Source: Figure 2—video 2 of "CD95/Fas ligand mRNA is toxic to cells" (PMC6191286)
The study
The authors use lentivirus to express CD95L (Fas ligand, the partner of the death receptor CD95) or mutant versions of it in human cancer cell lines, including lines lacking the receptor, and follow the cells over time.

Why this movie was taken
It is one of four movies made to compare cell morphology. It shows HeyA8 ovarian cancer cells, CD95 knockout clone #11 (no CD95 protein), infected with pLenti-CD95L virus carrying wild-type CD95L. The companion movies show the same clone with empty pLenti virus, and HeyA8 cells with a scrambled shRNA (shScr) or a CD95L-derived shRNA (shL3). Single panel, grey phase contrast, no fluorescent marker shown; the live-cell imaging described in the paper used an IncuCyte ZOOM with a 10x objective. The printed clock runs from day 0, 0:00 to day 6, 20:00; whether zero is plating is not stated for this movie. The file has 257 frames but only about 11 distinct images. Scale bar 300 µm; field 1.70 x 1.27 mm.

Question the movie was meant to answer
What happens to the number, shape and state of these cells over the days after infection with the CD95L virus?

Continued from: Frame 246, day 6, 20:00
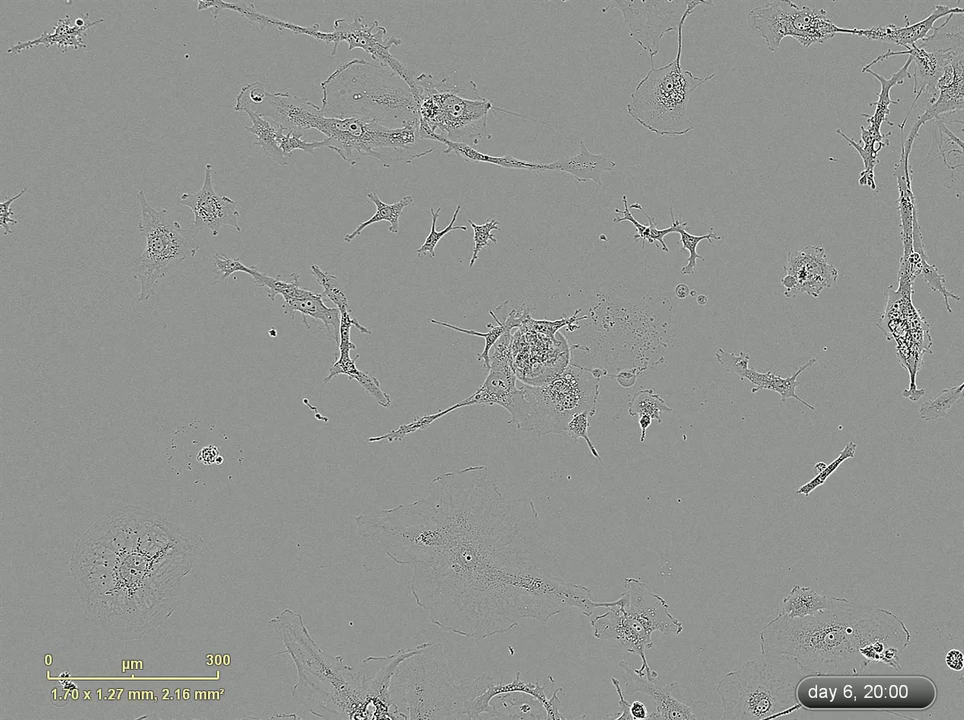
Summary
These HeyA8 cells lack CD95, so CD95L made from the virus cannot kill them through its usual receptor. Any harm must come by another route, such as CD95L RNA silencing survival genes. At clock zero about two dozen compact cells were attached. By 20 hours they had spread into motile stars and spindles. By day 2, 8:00 numbers had stalled: a few cells divided, others died, and several became broad and flat. From day 3 to day 5 one flat cell grew into a giant about 300 µm across with a single enlarged nucleus, without visible mitosis or fusion, so it is probably polyploid. Meanwhile some compact cells kept dividing: the central sisters became four by day 3, 8:00, and rounded cells gave pairs by day 5, 0:00, 4:00 and 16:00. The giant's vesicles filled, cleared and filled again; it collapsed into a sphere between day 6, 12:00 and 16:00 and had not re-spread at day 6, 20:00. Growth without division in many cells, limited division in a few and scattered death best explain this course, while adhesion and crawling largely survived.

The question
Largely answered with the control. Cell number stalled in the twenties until about day 3, then rose to roughly 40 to 45 by day 6, 20:00, less than one net doubling in nearly seven days, although migration blurs the count. Cells covered about 3% of the field at the start and 24% at the end. The same clone with empty vector went from about 40 to 70 cells by day 2, 8:00 and covered about 99% of the field by the end, so infection or knockout alone does not cause the failure. That field began denser, and each condition is one field, so sparse plating could still contribute. CD95 is not needed for the outcome if the knockout is complete. Very large, flat or vacuolated cells also occur with empty vector; what is missing here is the expanding mass of small dividing cells. HeyA8 cells with the CD95L-derived shL3 look similar, sparse, flat and vacuolated (about 30% cover at day 5, 15:00), while the scrambled control is confluent. That fits RNA toxicity, but likeness does not prove it.

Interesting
1. Small crawling cells persist beside giants through day 6, 20:00, and at least some come from ordinary divisions: one spindle left of centre rounded at day 2, 4:00, was two cells by 8:00 and four by day 3, 8:00, and a probable descendant was in mitosis at day 5, 0:00. Why they escape is a guess; they may express little CD95L or resist it. A fluorescent reporter linked to CD95L, with imaging every 10 minutes, would test this.

2. A cell at the lower left can be followed from day 0, 12:00 to day 6, 20:00 without dividing or dying. It changes from a small star to a flat cell about 180 to 200 µm across by day 5. This suggests lasting arrest, perhaps senescence, and shows that enlargement need not lead quickly to collapse. I am fairly sure of its persistence, but not of senescence. β-galactosidase staining, p21, EdU and DNA content would test it.

3. Large vacuoles preceded the giant's collapse, yet had filled and cleared from the same cell on days 3 to 4, and shrank in two other cells at the end. They may be swollen endosomes or macropinosomes that cells can clear. Reversibility is fairly sure; vacuole identity is unknown. Dextran uptake, LAMP1 and lipid dyes would identify them, and a membrane-impermeant DNA dye would time death.

